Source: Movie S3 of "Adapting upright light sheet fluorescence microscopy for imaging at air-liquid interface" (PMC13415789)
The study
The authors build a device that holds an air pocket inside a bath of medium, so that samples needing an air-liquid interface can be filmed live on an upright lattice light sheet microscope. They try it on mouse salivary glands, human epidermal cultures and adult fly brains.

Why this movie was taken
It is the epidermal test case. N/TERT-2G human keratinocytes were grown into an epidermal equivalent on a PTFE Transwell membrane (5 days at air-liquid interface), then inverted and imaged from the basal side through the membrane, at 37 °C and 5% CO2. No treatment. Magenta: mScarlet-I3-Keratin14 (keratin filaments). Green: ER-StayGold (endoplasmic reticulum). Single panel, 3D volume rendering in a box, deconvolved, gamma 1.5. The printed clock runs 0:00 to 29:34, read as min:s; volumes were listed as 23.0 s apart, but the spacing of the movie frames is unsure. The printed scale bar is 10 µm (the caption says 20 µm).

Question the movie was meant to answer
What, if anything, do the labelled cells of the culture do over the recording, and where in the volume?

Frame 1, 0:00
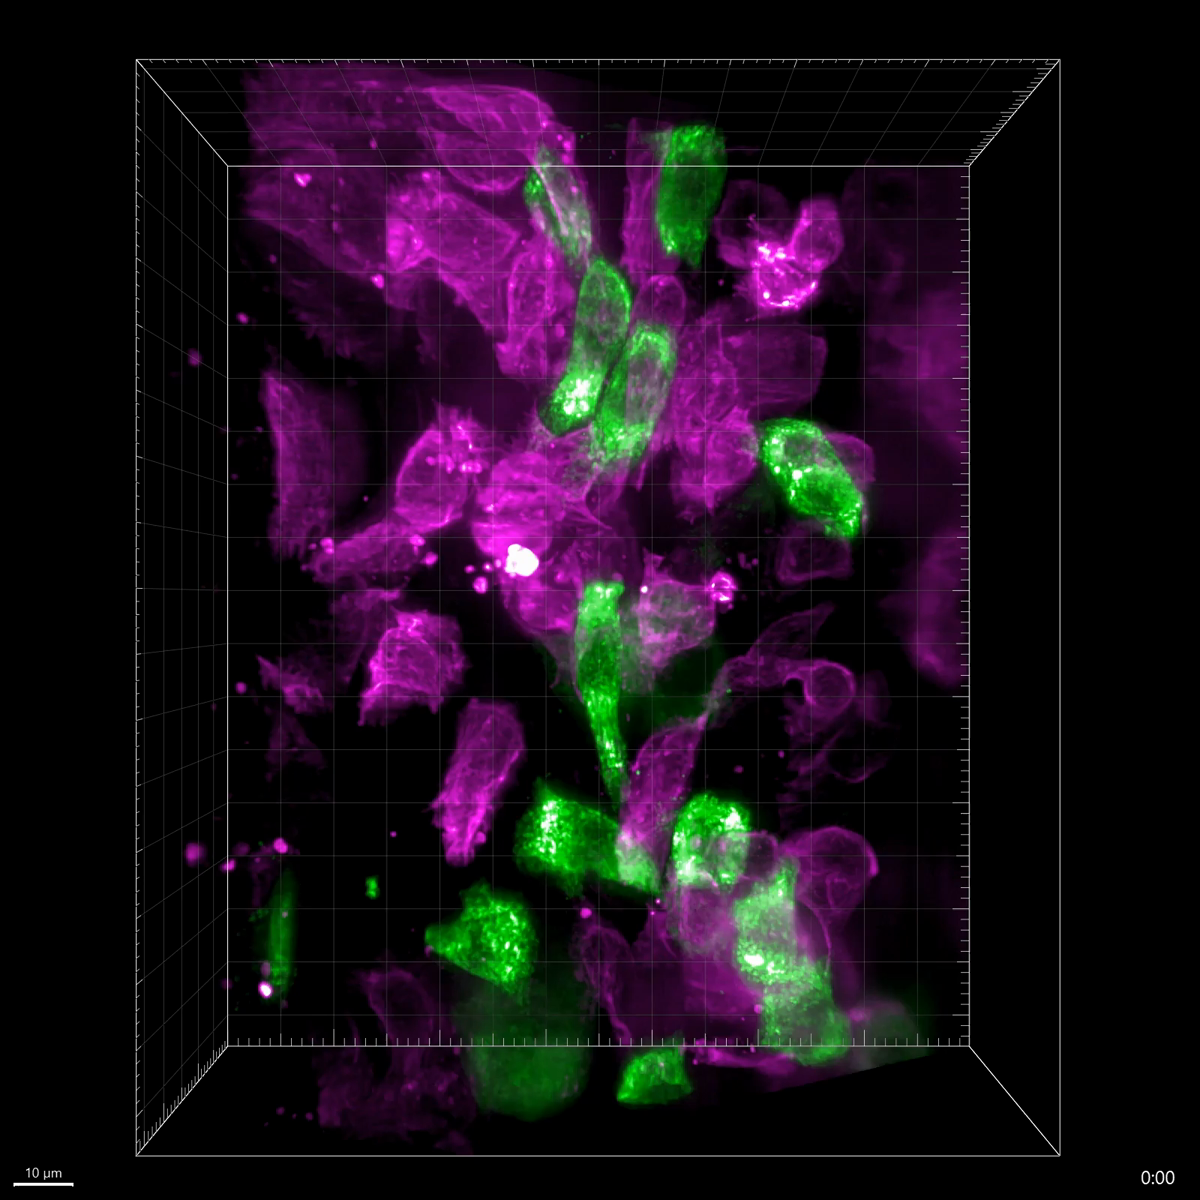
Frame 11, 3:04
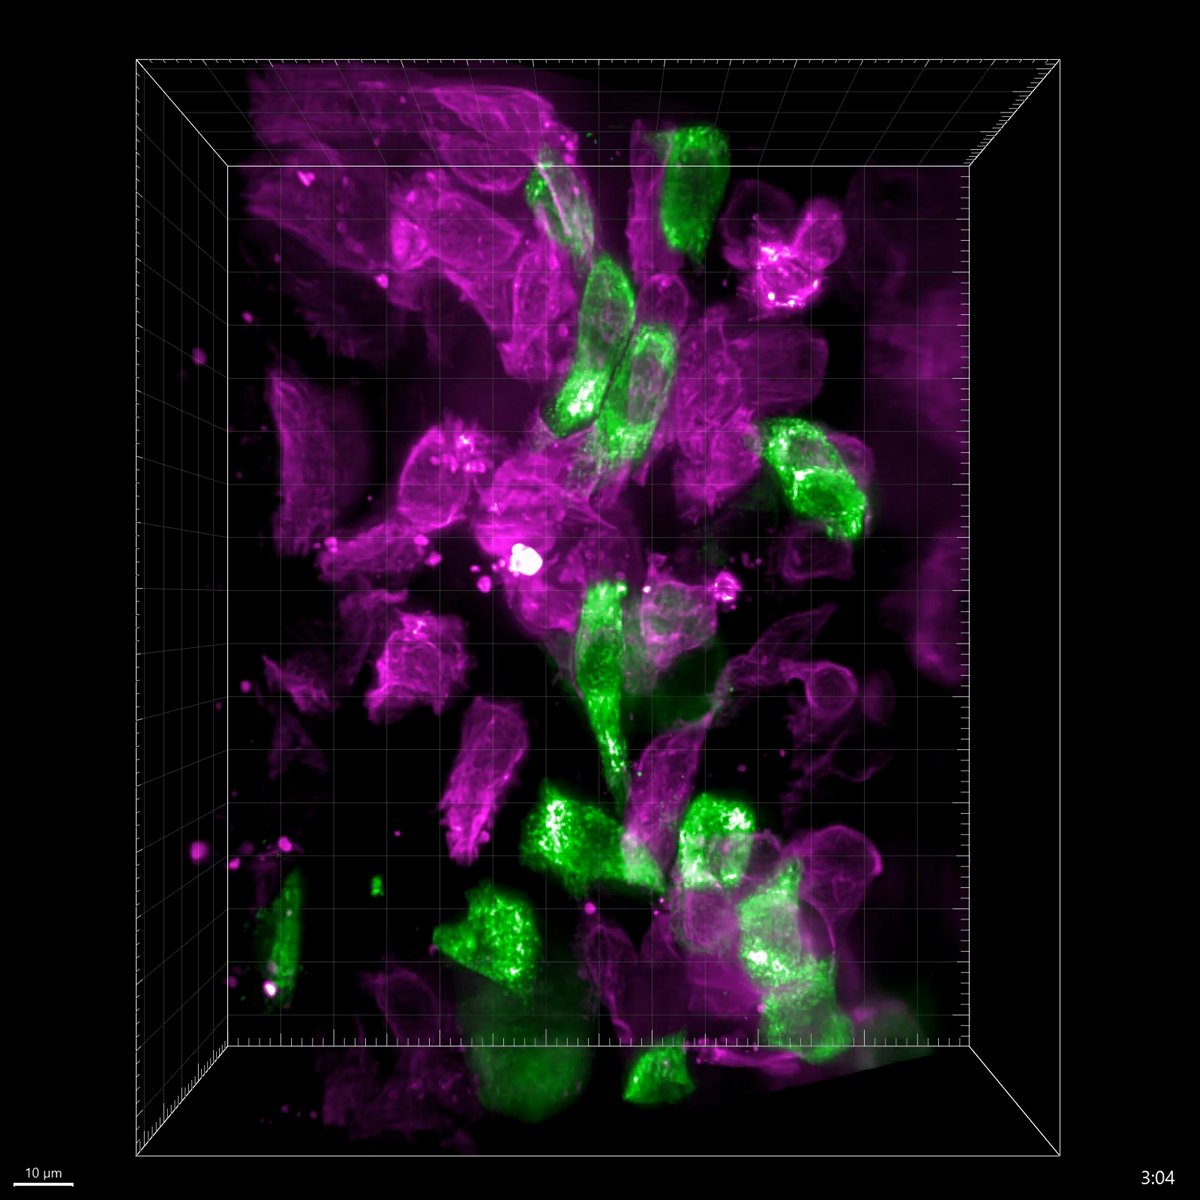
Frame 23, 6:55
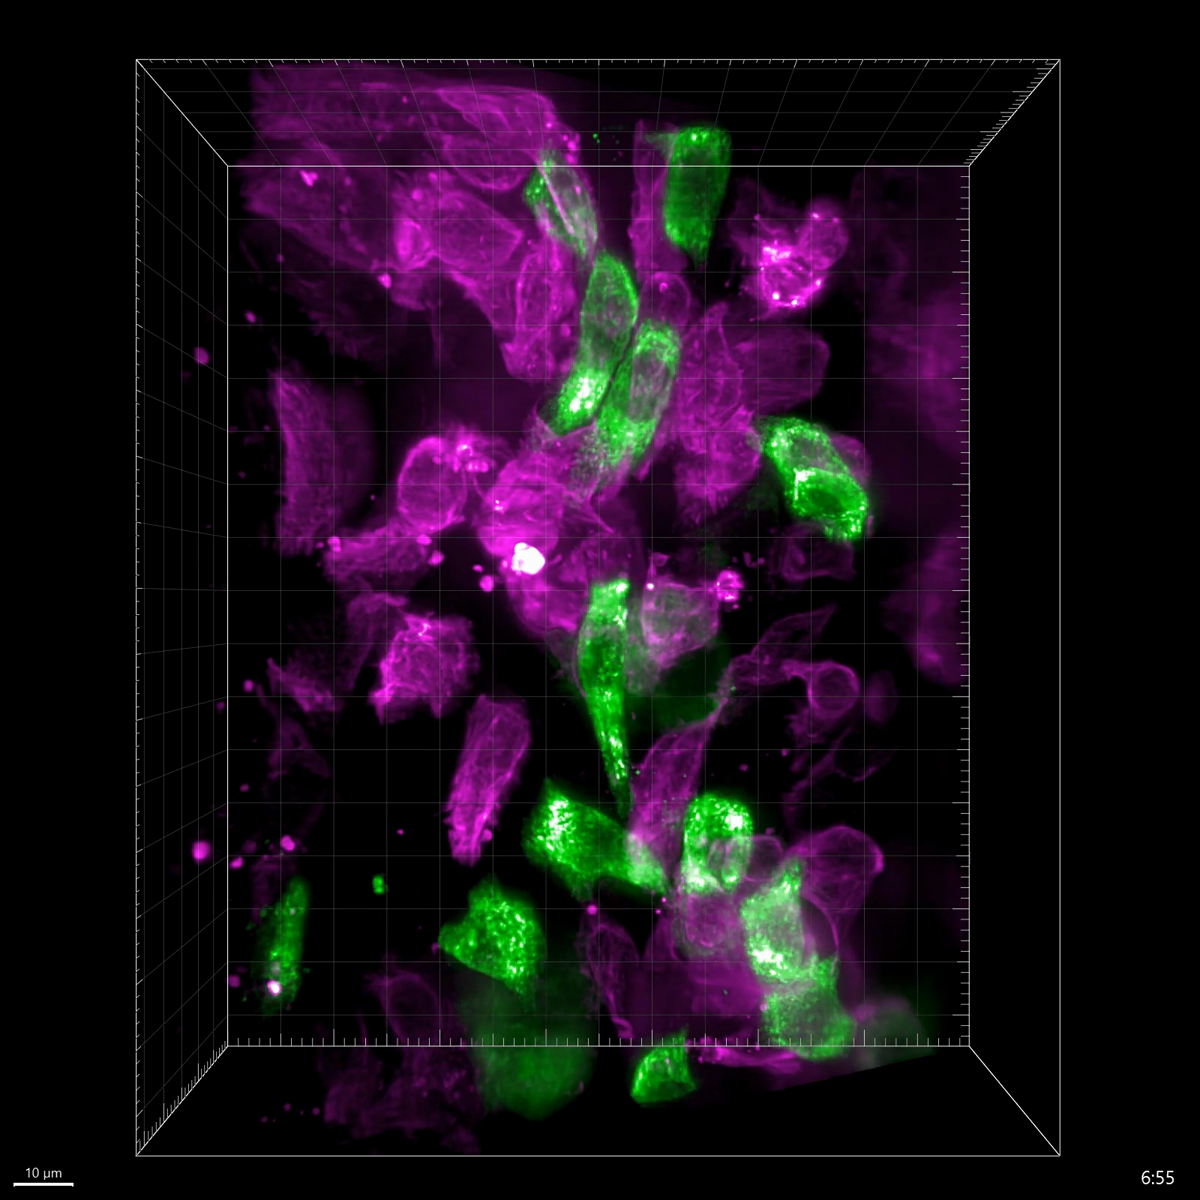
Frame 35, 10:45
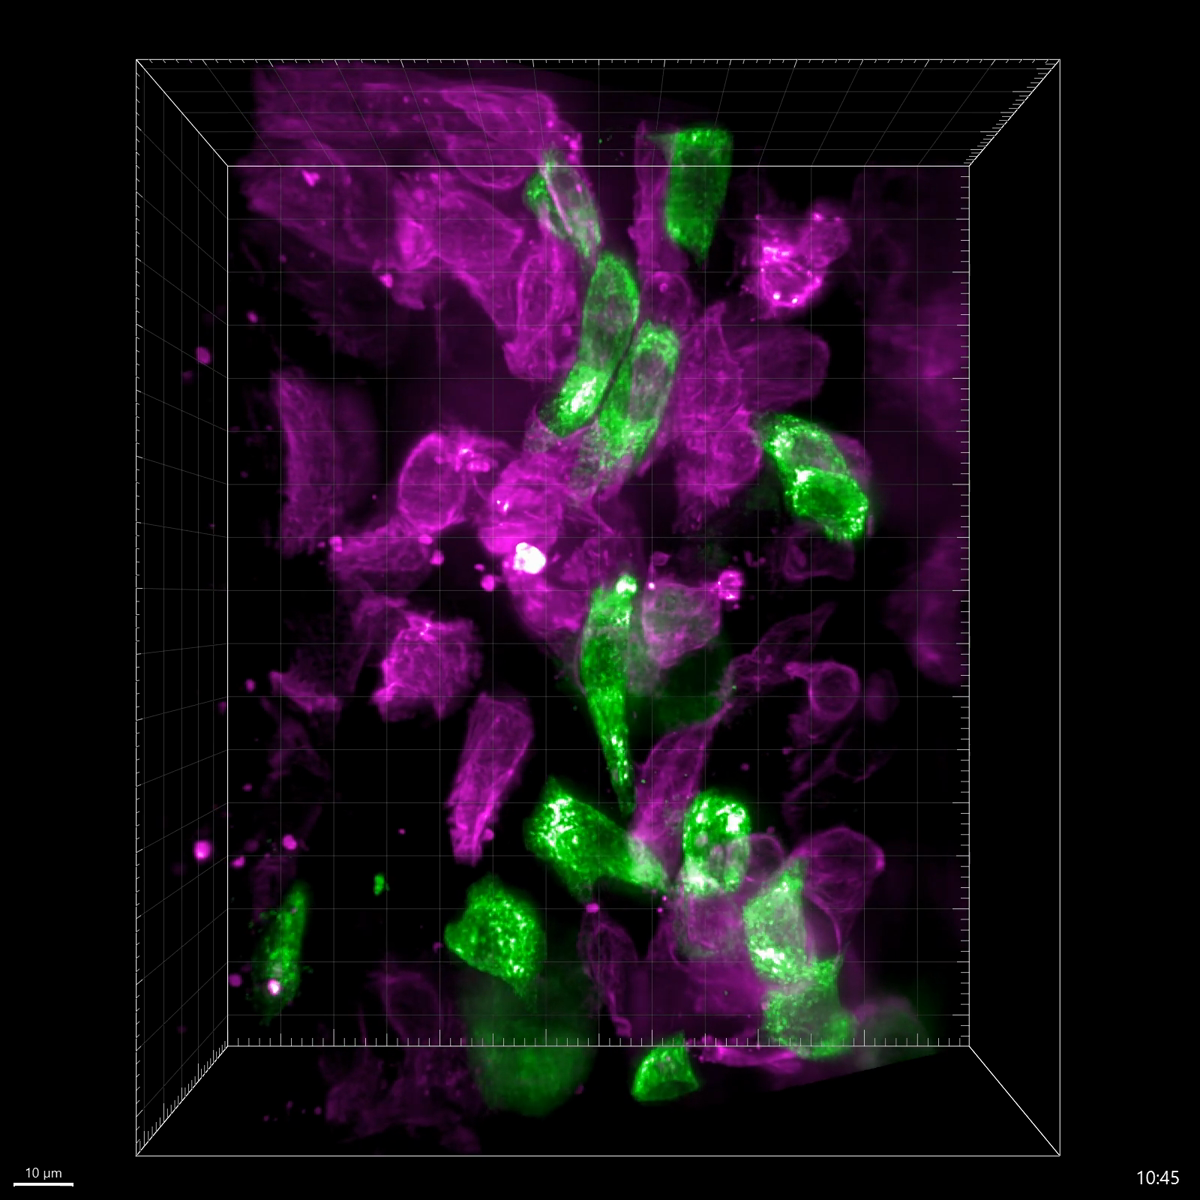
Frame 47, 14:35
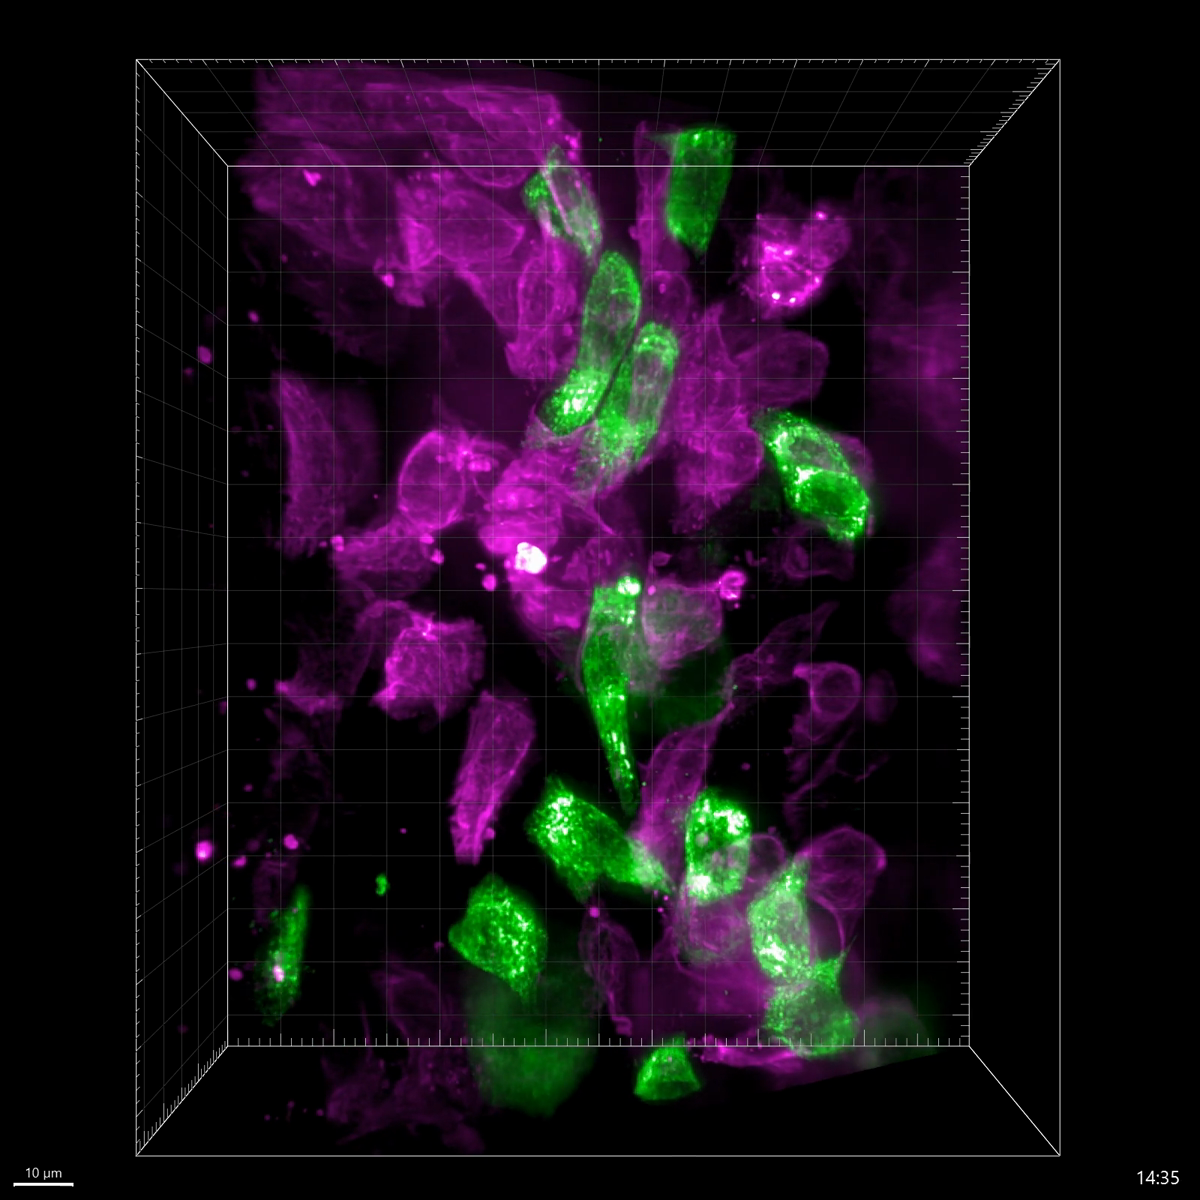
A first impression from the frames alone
Separate keratinocytes withdraw protrusions in the same half hour, almost all in one direction: inward. Frames show tips and lobes drawing in across the volume, in cells with either label, with little matching outgrowth. In ordinary fluctuating epithelium one expects extension and retraction to balance, so a one-sided trend suggests a shared cause: relaxation after inversion, loss of basal adhesion, rising contractility, light stress or a change in humidity at the air side. Withdrawal is seen; the shared cause is inference. In ER-labelled cells, ER leaving a thin tip could look the same, but the K14 cells shorten too.

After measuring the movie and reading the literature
Skin cells reshape both ways, not just inward
In a living human skin culture four named cells do pull in a tip over half an hour, but about four in ten of the large edge movements measured in twelve cells go outward, so a nearly all-inward shared withdrawal does not hold up, although a slight inward excess remains.

The cause of any shared withdrawal cannot be tested here: one culture, no control, no membrane marker, a projected rendering. What can be tested is whether movement is nearly all inward. It is not.

The withdrawals themselves are real. All 4 named tips draw in: about 5 um in the far-end ER cell, 4 um in the elongated K14 cell, 3 um in the angular ER cell, and a shortened arm in the round K14 cell. Both labels show it.

Outgrowth was overlooked. I divided the outlines of 12 separable cells into 192 sectors. Over the movie, 36 to 41 sectors move inward by more than about 1 um and 25 to 30 move outward, against 0 to 6 in a noise control. So about four in ten large moves are outward. At a middle threshold, 9 of 12 cells keep their projected area within 5%, two ER cells at opposite ends shrink by about a fifth, and one K14 cell grows. A dim K14 sheet at left more than doubles its lower area at a middle threshold while its label fades and an empty control box stays flat. The elongated K14 cell, one of the reader's examples, appears to swell downward as its left tip retracts.

Some results go against this reading. Inward moves lead at every threshold, and in 8 of 12 cells against 2 (p about 0.11). Field-wide lost area exceeds gained area at all eight settings, 1.1 to 1.9 fold. ER protrusion area falls at low thresholds. The excess sits mostly in ER-labelled cells: 31 in and 16 out, falling to 20 and 16 without the two shrinking cells; the three K14 cells go 6 and 10. A weak contraction in some cells, or ER leaving tips, is therefore possible but not shown.

Movie S4, the same recording to 45 min, shows one ER cell's foot widening while its neighbour narrows to a tail. The paper arrows that region as 'cell extension' in Fig. 3c and reports 'cell shape changes'; it does not name withdrawal.

Timing gives a hint only: shared drift levels off by about frame 59 while the far-end ER and elongated K14 tips keep retracting, which argues weakly against one relaxation after inversion. The angular ER tip, however, moved mostly early.

The nearest paper opened, StrataChip, already films keratinocyte shape dynamics and delamination in cultured human epidermis. Left as new is only the description of these single tips. Verdict: real tip withdrawals within two-way reshaping; the nearly all-inward trend is refuted in the cells counted, a slight inward excess is unresolved, and the shared cause is untested.

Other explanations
1) A weak shared contraction or adhesion loss, mainly in ER-labelled cells, on top of ordinary reshaping: about 15%. For: 31/16 inward/outward ER sectors, two distant ER cells -17 to -20%, field loss above gain. Against: excess nearly vanishes without those two cells (20/16), K14 cells go 6/10, one culture only. Cause untested.
2) ER leaving thin tips without membrane retraction, as the main reason for the ER excess: about 6%. For: no membrane marker; protrusion loss is ER-only and at low thresholds. Against as a full account: K14 tips retract too.
3) Drift, tilt or perspective: about 4%. For: drift differs across the field, about 7 px right to 11 px left; projection only. Against: opposite edges of one cell move differently; result holds after per-cell alignment.
4) Bleaching or thresholding producing all withdrawals: about 3%. Against: the named tips retract at both relative thresholds where the profile could be read, and dim K14 spreads.

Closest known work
Nearest opened: PMC13759492 StrataChip (passages): live 3D imaging of human epidermal culture with layer-specific morphodynamics, and basal cells progressively reducing matrix attachment as they delaminate; same kind of behaviour, different system, 3-5 min intervals, no claim of synchronised withdrawal. PMC13415789 (source, opened): same recording, cell shape changes and an extension. PMC7099034 (passages): granular cells expand then flatten in an epidermal equivalent; other layer, 3-5 h. PMC5849617 (passages): Dsg1-driven delamination in organotypic culture scored by layer position, not tip motion. PMC8718804 (search summary only, a check, not opened): low blue light alters PC3 cell motility; a lead for the light rival, not evidence. Left as new: only the description of individual tips withdrawing in this recording; the shared inward trend is not established.

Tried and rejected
Repeated frames: 27 of 93 steps are near-duplicates, harmless to trends. Block correlation gave zero shifts in many ER tiles, locked or empty; replaced by debris tracking, with one failed spot outvoted by the median. Segmentation of touching K14 cells (elongated, arm) leaked into neighbours, so those two named cells are not in the 12-cell test. K5 and K1-lobe line profiles failed; replaced by box areas with an empty control. Hand-picked line profiles are selected and were backed by the sector test. Mask alignment itself pushes inward and outward toward balance, so drift-only counts are given too. An earlier balance run hit its shift limit for two cells (left-edge ER, spindle ER); a check widened it, and the left-edge cell's net gain in checks shrank to +1 to +7%, so I no longer count it as growing.

